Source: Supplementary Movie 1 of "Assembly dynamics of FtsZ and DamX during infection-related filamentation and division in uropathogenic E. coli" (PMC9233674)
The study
The authors infect cultured human bladder epithelial cells with the uropathogenic E. coli strain UTI89, then expose them to a flow of human urine for about 20 h so that bacteria, including long filaments, are released. They collect these bacteria and use light microscopy to study their growth, division and survival, and the division proteins FtsZ and DamX.

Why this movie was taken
It is part of the basic description of released filaments, before any division protein is labelled. Filaments were washed, resuspended in LB, placed on an LB-agarose pad and filmed live at 37 °C. Two panels show the same field: left, fluorescence, probably cytoplasmic sfGFP made constantly from a plasmid (the marker is not stated for this movie); right, bright-field. The printed clock runs from 0 to 140 min over 29 frames, which fits one frame every 5 min. Scale bar 10 µm.

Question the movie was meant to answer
What does each filament do over time after being moved to rich medium, and do neighbouring filaments behave alike or differently?

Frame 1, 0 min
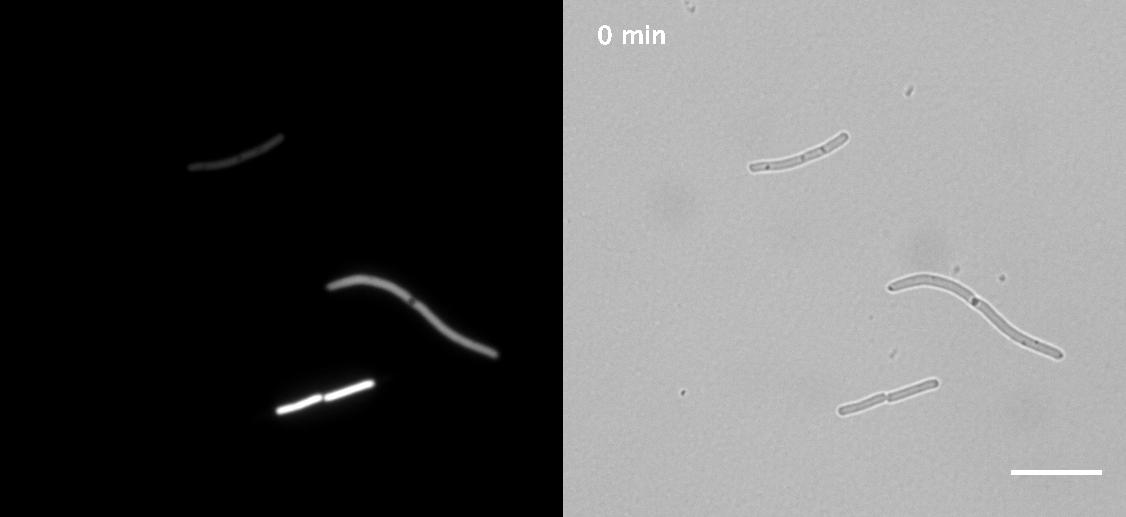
These are uropathogenic E. coli that grew inside bladder cells and were released under urine flow. In a normal rod, elongation and division are coupled: FtsZ polymerises into a ring at midcell, between segregated chromosomes, and recruits the machinery that builds the septum. During infection some bacteria keep elongating while division is held back, producing filaments. Rich LB at 37 °C now tests whether each filament can resume growth and divide back into rods, or whether some cannot.

At the start, three separate bacterial units sit in different states. The longest is an undulating filament of about 20 µm with no obvious constriction. A dense granule near its middle excludes the cytoplasmic fluorescent protein, so it is probably an inclusion of aggregated protein or stored polymer, though a septum beside it cannot be ruled out. A shorter filament, about 11 µm, holds several dense granules and very little fluorescent protein, which could mean plasmid loss, weak synthesis or leakage from a damaged cell. The third is a pair of roughly 5 µm cells, rich in fluorescent protein, whose cytoplasms are already separated by a clear gap, so division there is complete or nearly so. One frame cannot show which of them are alive and growing.

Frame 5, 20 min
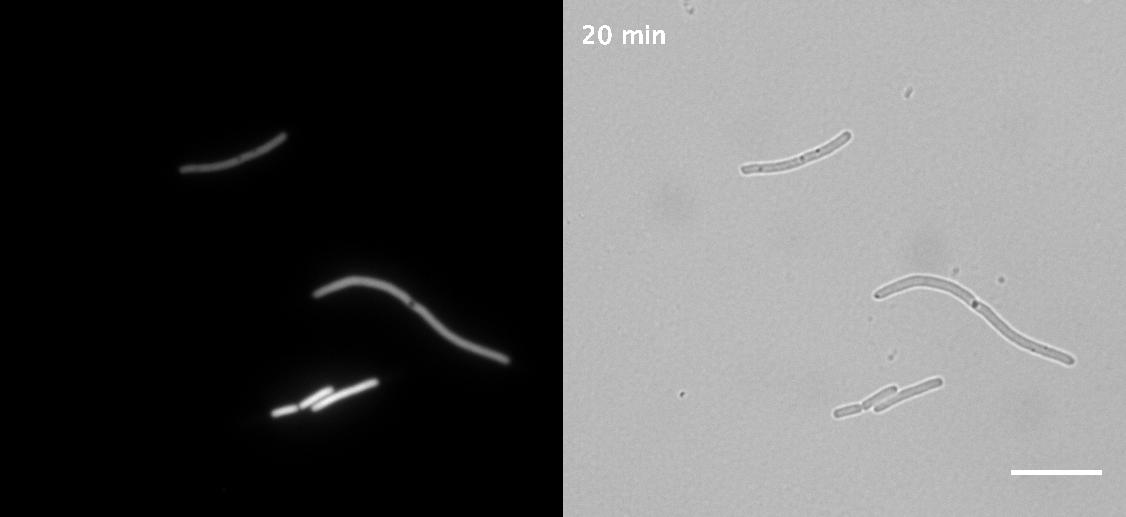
All three units have resumed growth in rich medium, but at different rates, and only the short cells divide. One of the pair had split by 5 min into unequal daughters of roughly 2 and 3 µm, so its septum was probably already advanced at the start. Both daughters lengthen, and the inner one slides alongside the sister cell, which has grown by about a third without dividing. Their poles now move past each other, so that earlier division is complete. Their fluorescent protein falls, probably through dilution by growth, perhaps with bleaching.

The two filaments elongate only about 10–15% and show no clear new constriction, so wall synthesis is active while division still lags. In the long filament both arms extend away from the central granule. The faint filament brightens as it lengthens, which argues against the leaky, damaged cell or complete plasmid loss suggested earlier; it is probably recovering protein synthesis. Its dense granules persist, so they do not prevent growth.

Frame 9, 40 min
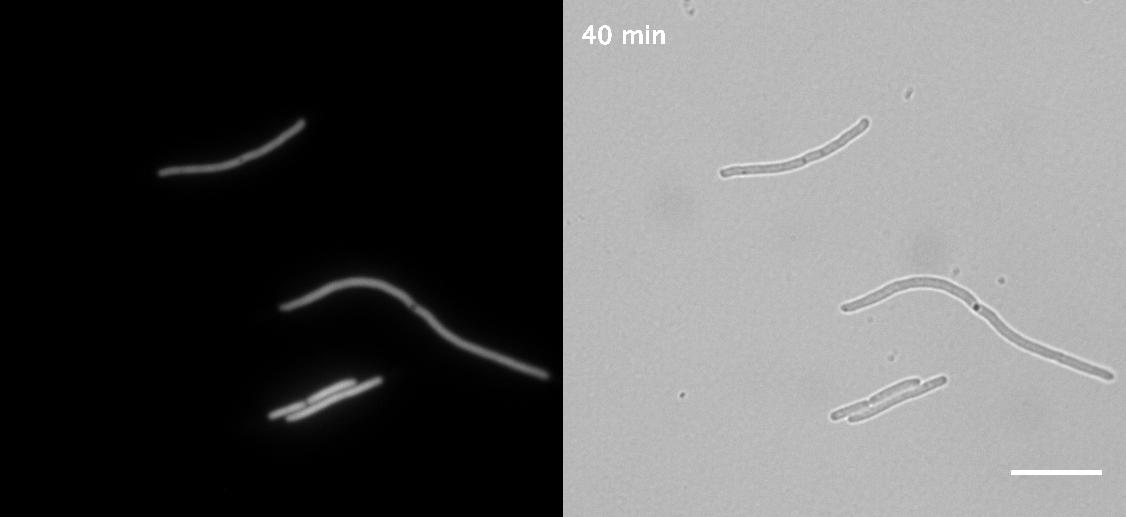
All three units have left the initial lag and are now elongating fast, still without completing a new division. Over these 20 min both filaments lengthen by about 35–40%, to roughly 32 and 17 µm, against 10–15% before, so their growth has nearly caught up with that of the short cells. In the long filament both arms push outward while the central granule stays put. That fits wall insertion along the sides of both arms, as known for E. coli, rather than growth at one tip.

The undivided sister cell grows by about half, to 11 µm, with no clear constriction, so it now behaves more like a filament than a rod; its division block probably persists too. Its two smaller neighbours lengthen beside it.

The smaller granules in the faint filament become less distinct, perhaps because stored material or aggregates are being used or cleared, although focus could contribute. The long filament's granule persists without a deepening constriction beside it, which favours an inclusion over an active septum.

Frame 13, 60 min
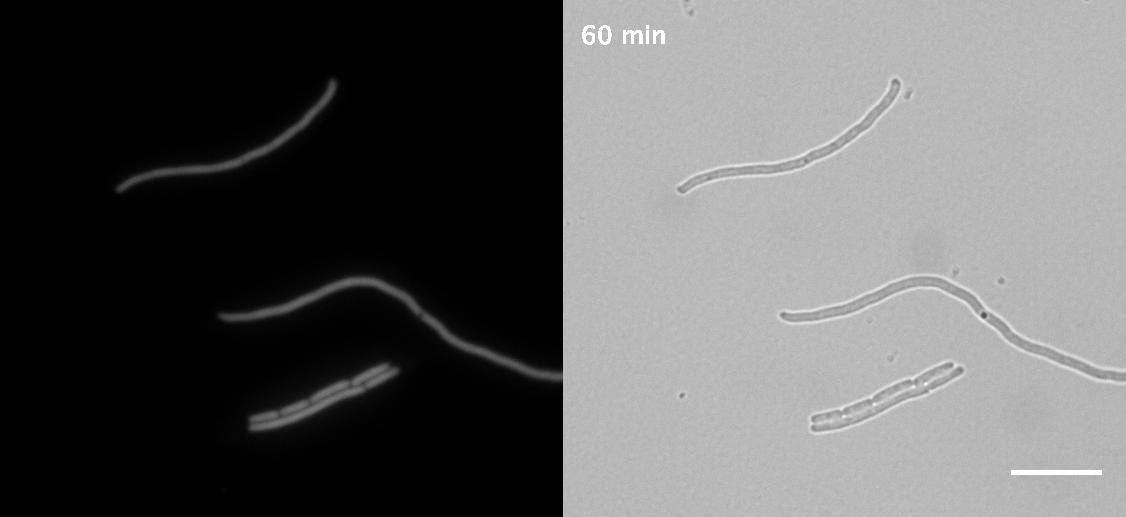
Division resumes in the short cells, while both filaments grow faster without visibly dividing. The outer small cell splits near its middle by 45 min, and its inner neighbour does the same by 55 min, making a row of four. These first septa at midcell suggest that chromosome segregation and septum assembly are coupled to growth again.

The long sister cell reaches about 17 µm before a gap breaks its fluorescent cytoplasm at 60 min, roughly a quarter of its length from one end. The block I inferred at 40 min was therefore a delay. Elongated cells holding several chromosomes are known to use such off-centre sites, so it is probably cutting off a rod of about 4 µm.

The faint filament lengthens by about 60%, to roughly 27 µm, and the long filament's fully visible arm by about half; its other tip has left the field. Neither shows a clear new septum, so rapid growth alone does not trigger division. Fluorescence falls in all, consistent with dilution, perhaps with bleaching.

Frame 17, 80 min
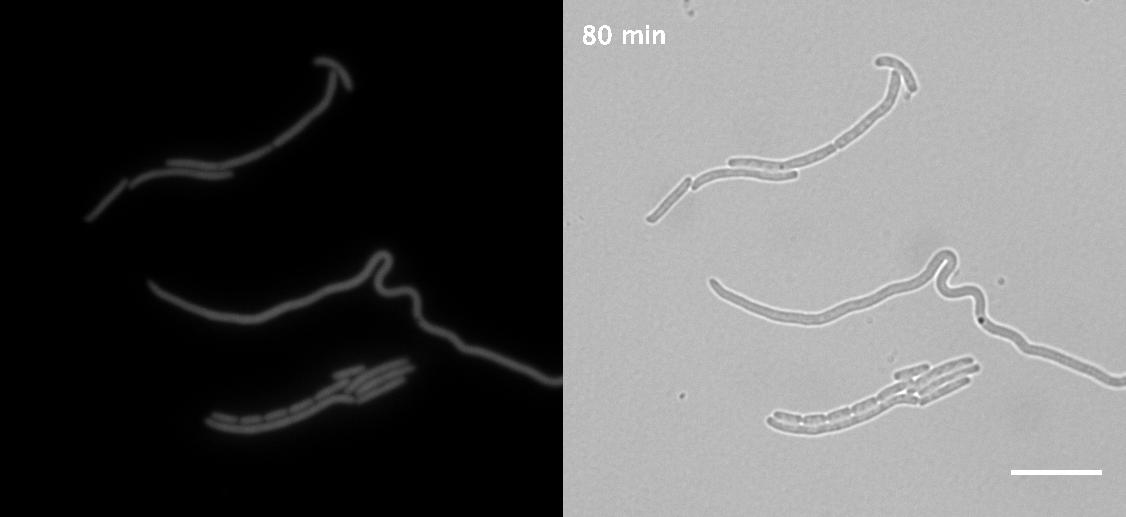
The faint filament now divides, so its block was a delay, while the long filament keeps growing without a visible septum. By 70 min the faint filament has split near its middle and cut off a rod close to one end. A rod separates from the other end by 75 min, and another break follows by 80 min, leaving five cells of about 5–13 µm. The new poles near the middle slide past each other, which confirms full separation. So many divisions within 15 min suggest that several Z-rings matured together, probably between chromosomes that had already segregated.

The long filament's arm lengthens by about two-thirds, to roughly 40 µm, and buckles into a hairpin near the granule. Growth along the arm's length against friction with the pad probably compresses it; active bending is unlikely.

The long sister cell releases its rod and then sheds a second from the same end, keeping a body of about 18 µm. Neighbouring short cells also divide, and crowding pushes one out of the row.

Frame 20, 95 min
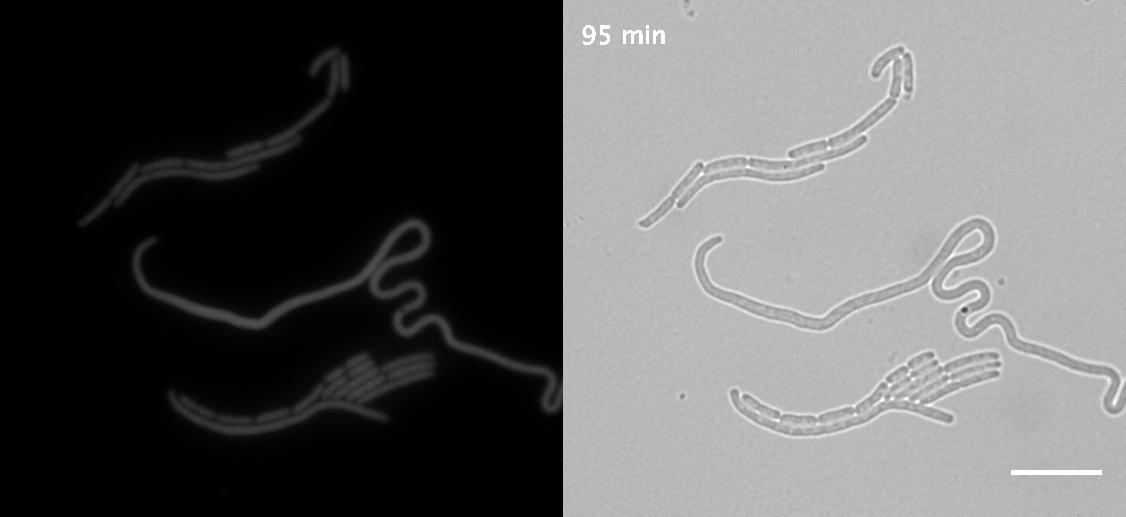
The long filament still grows without dividing, and its neighbours now differ from it sharply. Its fully visible arm lengthens by about half in 15 min, from roughly 40 to 60 µm (doubling in about 25 min), with cytoplasmic fluorescence continuous and no clear constriction. Growth itself is vigorous, so the hold is probably specific to division: FtsZ rings may be missing, or formed but unable to constrict; this movie cannot tell which. Raised transcripts for ring components in UTI89 filaments elsewhere (PMC4981707) favour the second.

A stretch of the outer arm is also becoming 10–15% wider than the thin part near the loop, an early sign that the wall's width control is loosening there before any septum shows.

The hairpin widens into a loop, and tighter folds form around the granule while the outer arm stays extended. This supports compressive buckling: wall inserted all along the cell pushes both long arms outward, so stress should peak near the middle, where the granule began.

The faint filament's five cells become roughly ten. The curved terminal cell splits near its bend, and its daughters fold into a V.

The long sister cell grows from about 18 to 26 µm without a clear new septum, its free end swinging away from the shed rods.

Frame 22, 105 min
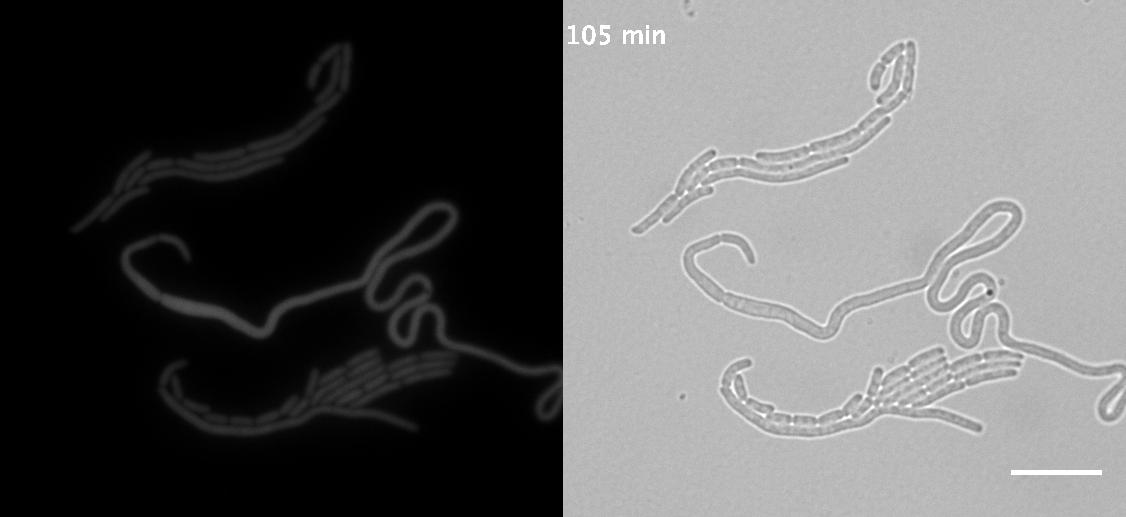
The long filament has begun to divide, so its hold on division was also a delay rather than a permanent block. By 105 min a clear break crosses its outer arm, and a fainter one lies nearer the tip. They mark off an end piece of about 4–5 µm and a neighbour of about 10 µm; the breaks show partitioning, not yet full separation. Septa therefore appear first toward a pole, while the folded middle remains undivided, perhaps because Z-ring maturation or chromosome segregation differs along the cell.

The clear break lies within the stretch that was already widening at 95 min. Just inward of it the arm is now about 40% wider than the thin arm, with mottled cytoplasm, and the neighbour's adjoining end is also broad. The widening thus began before the septum was visible and spans both sides of it, so local loss of width control in wall synthesis is likely, though its cause is not visible. Stronger fluorescence there is expected from a thicker cell. The loop lengthens and the folds carry the granule along, so growth continues.

Many of the faint filament's descendants divide again. The long sister cell now forms a break too, marking off a short piece at its hooked free end, the end opposite its earlier rods; the rest of its body stays undivided.

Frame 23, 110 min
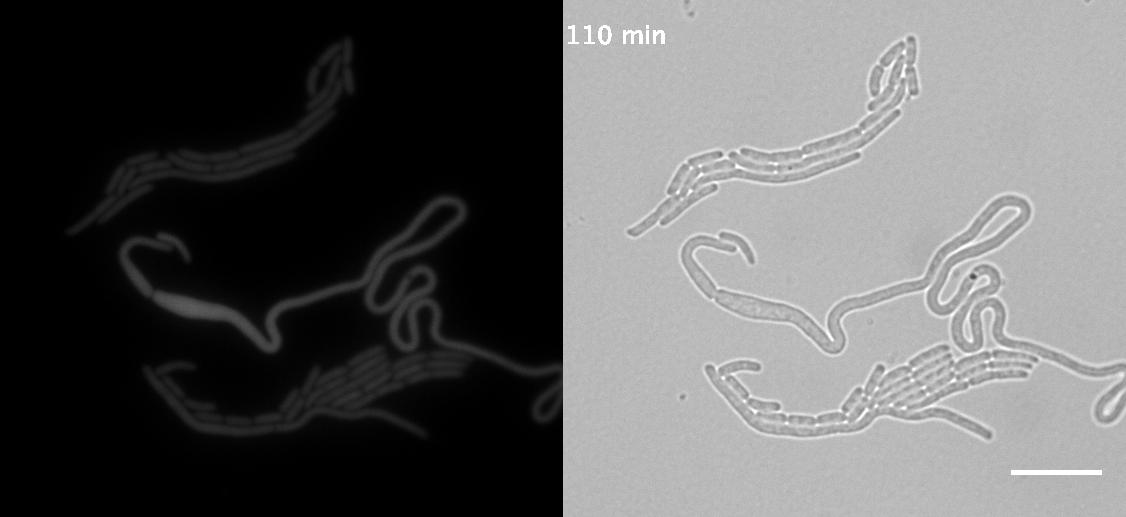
The long filament completes its outermost division but loses control of width just inward of the next septum. Its end rod, about 4–5 µm, now overlaps its neighbour with a free pole, so the fainter of the two earlier breaks has become full separation. The clear break still joins the neighbour and the main arm end to end. Beside it, the main arm swells into a spindle roughly twice as wide as the thin arm, with stronger fluorescence as expected from a thicker cell. This supports a real, local failure to maintain rod shape, probably through misplaced or weakened wall synthesis under turgor. The fluorescent protein is retained, so the cell has not lysed. A nearby bend sharpens as growth continues to buckle the arm.

The dense granule passes round a fold toward the swollen end. Its distance from the clear septum grows only about 6%, although the neighbour lengthens about 12%, so it probably slides a few micrometres inside the cell, perhaps drawn by cytoplasm filling the spindle. That fits a loose inclusion rather than a septum.

The long sister cell releases the rod at its hooked end, about 4 µm, which pivots off the new pole. Its long remainder, about 35 µm, shows no clear septum, so shedding from its ends has not restored normal length. The faint filament's descendants also keep dividing.

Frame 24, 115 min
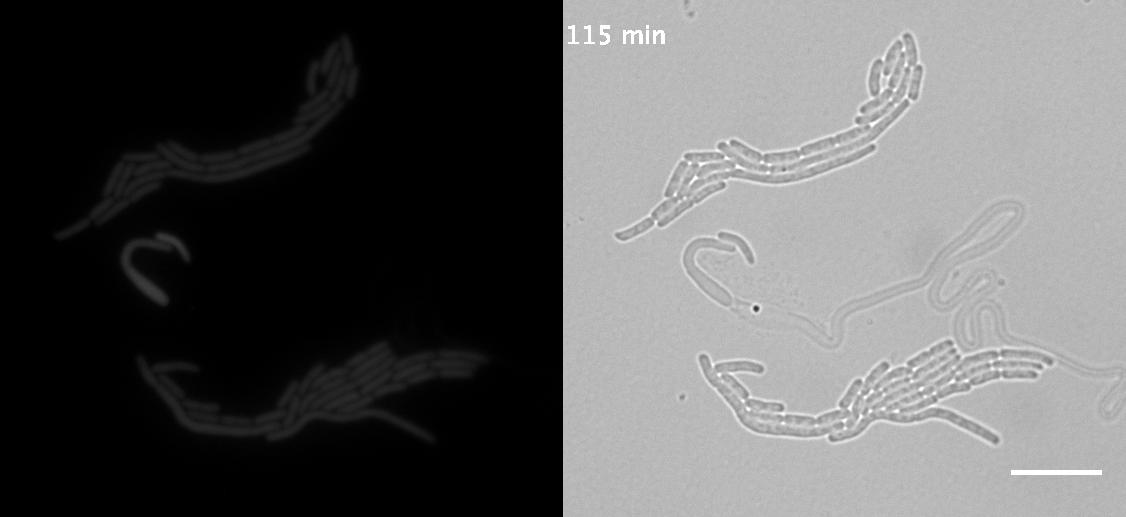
The long filament's main body has lysed within five minutes. Its fluorescent protein is gone from the thickened arm through the loop and folds to the stretch leaving the field, so this whole length shared one cytoplasm and a single breach could empty it. The pale, empty envelope keeps its bends, probably because the peptidoglycan sacculus still holds the shape. Scattered debris and collapse where the spindle had been suggest that the wall failed there under turgor. A dense granule now lies in that collapsed stretch and is missing from the folds, probably swept there by the outflow. What weakened the wall is unknown; faulty synthesis is likely, but a phage or toxin cannot be excluded.

The hooked neighbour and the end rod remain fluorescent. The clear break had therefore already sealed off the cytoplasm, and division spared these pieces from the leak. The neighbour's end beside the old septum is broad, however, so its wall may share the defect and its survival is not yet shown.

Both nearby groups of cells keep fluorescence and continue growing, so the death is confined to one cell, not caused by a general failure of the medium or pad. The long sister cell even splits near its middle into two halves of about 20 µm, whose new poles slide past each other; midcell division has now joined shedding from its ends.

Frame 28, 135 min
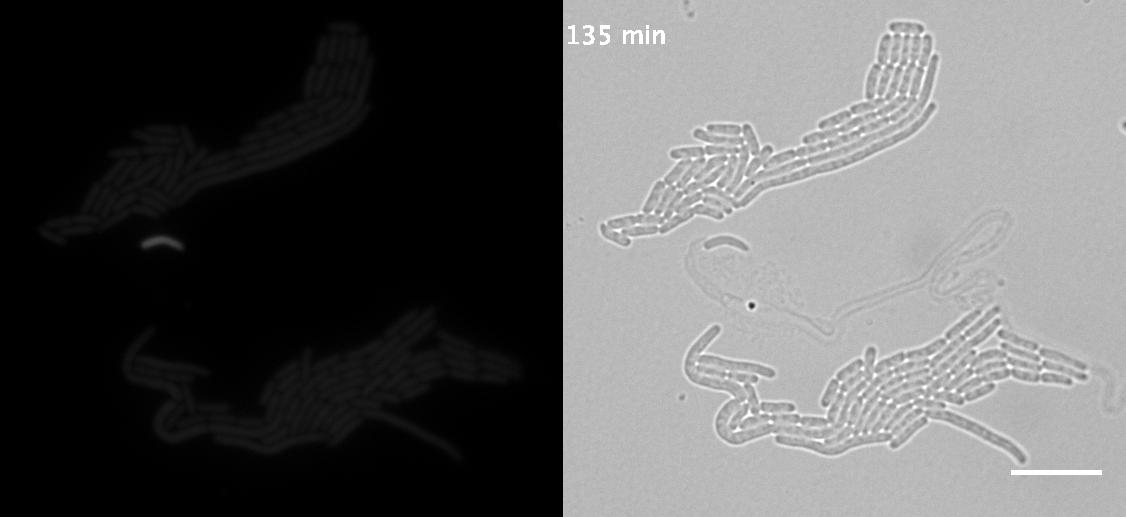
The hooked neighbour lyses by 120 min, losing its fluorescent protein and leaving a pale envelope. The septum therefore delayed its loss by at most minutes, and only the end rod outlasts the leak. Two separate cytoplasms failing so close together suggests a defect they shared before dividing, such as weak wall synthesis across the widened stretch in which their septum formed, or collapse of that septum; phage or toxin remains possible.

The end rod keeps its fluorescent protein but stays about 5 µm for 20 min, so it is intact yet apparently arrested. Its signal rises by about a quarter while its growing neighbours dim, perhaps because protein still accumulates or matures without dilution by growth. Each colony's summed signal barely changes, so dilution rather than bleaching explains most of the dimming. The empty sacculus fades, consistent with slow breakdown.

Beside it, both colonies keep growing and dividing. One half of the long sister cell splits again by 125 min and yields a further rod, yet its free end is still about 12 µm long. Cells pack into parallel ranks, while longer ones remain and bend sharply where growth meets resistance. Released filaments thus reach different fates: recovery, delayed division or lysis.

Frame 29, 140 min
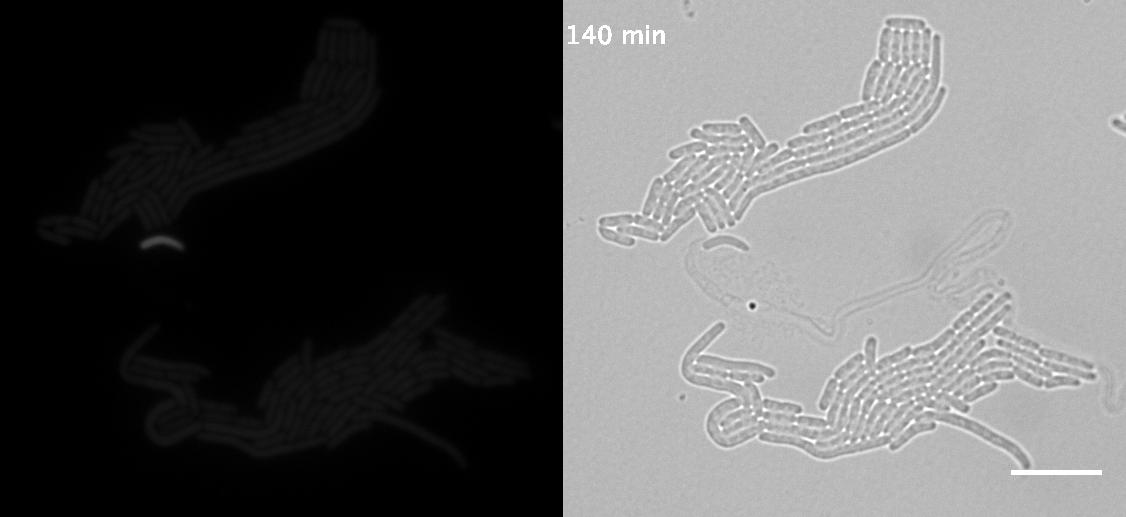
Over these last five minutes both colonies keep growing, and their own expansion rearranges them. Beside the end rod, a few short cells swing out of the oblique ranks and now point their poles almost at it. In the other colony, the sharply bent cells close into a rounded loop around shorter neighbours. Both changes fit crowding: each cell lengthens along its axis, and those unable to slide past neighbours rotate or buckle. Active movement isn't needed to explain them.

The end rod still holds its fluorescent protein and stays about 5 µm, so its envelope is intact but 25 min without visible growth in rich medium strengthens the case for arrest. Whether it can recover is unknown. The empty sacculus hardly changes, and living cells next to it remain intact, which argues against a rapidly spreading lytic agent, though not against a slower phage.

Several long cells persist among the rods, so the return to normal length is incomplete. Neighbours given the same medium thus diverged: two lineages multiplied, while the longest filament restarted division late and mostly lysed.

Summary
Elongation and division are separable in these released bacteria: wall synthesis resumes soon after transfer to LB, while septation follows on a different schedule in each cell. All units elongate by 20 min, but only one cell of the short pair has divided by then. Its sister grows to about 17 µm, sheds rods from one end from about 60 min and from the other at 105–110, and splits near its middle by 115. The faint filament grows undivided from about 11 to 28 µm by 60 min, splits at several sites between 70 and 80 min, and founds a colony composed mostly of short cells. The longest filament keeps growing, and its arm buckles because both halves push outward against friction. Its outer arm begins to widen by about 95 min, first partitions near one tip at 105, swells into a spindle at 110, and has lost the cytoplasm of its main body by 115. The hooked neighbour lyses by 120, leaving one intact, apparently arrested rod. Both colonies multiply to 140 min. Late reporter dimming is mostly dilution by growth: each colony's summed signal barely changes after 115 min.

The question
Neighbouring filaments behave differently although they share one pad. The faint filament delays division, then reverts largely to rods (60, 95 and 140 min). The longest elongates vigorously, starts division late and mostly lyses (95, 105 and 115 min). The short pair shows that even sisters diverge: one lineage divides repeatedly, while the other filaments, sheds rods and only later divides at midcell (60–115 min).

The movie answers clearly for these individuals but only partly for the population. It follows three starting units, and part of the longest lies outside the field. It cannot show how common each fate is, whether length predicts lysis, or what FtsZ and DamX are doing.

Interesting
1. The long filament's dense granule slides toward the swelling before lysis. At 115 min it is missing from the folds, and a similar granule lies by the breach, about 60 µm away along the cell. Outflow probably swept it through one continuous cytoplasm, which supports an inclusion over a septum. Moderately sure; a second granule is possible. Test: millisecond imaging with labelled aggregates or polyphosphate.

2. Width control loosens 10 min or more before a septum is visible there. The septum then forms inside the widened stretch, and the compartments on both sides lyse within minutes of each other. A side-wall defect may therefore come first, with septal synthesis adding to it or merely coinciding. The sequence is clear, the cause uncertain. Test: fluorescent D-amino acids with MreB and FtsZ reporters, osmotic protection, and assays for phage induction.

3. The end rod keeps its reporter but does not visibly grow for 25 min. It could be dormant, lacking an intact chromosome, or damaged. Confident of the stall, unsure of the reason. Test: DNA and membrane-potential dyes, then longer filming for regrowth.

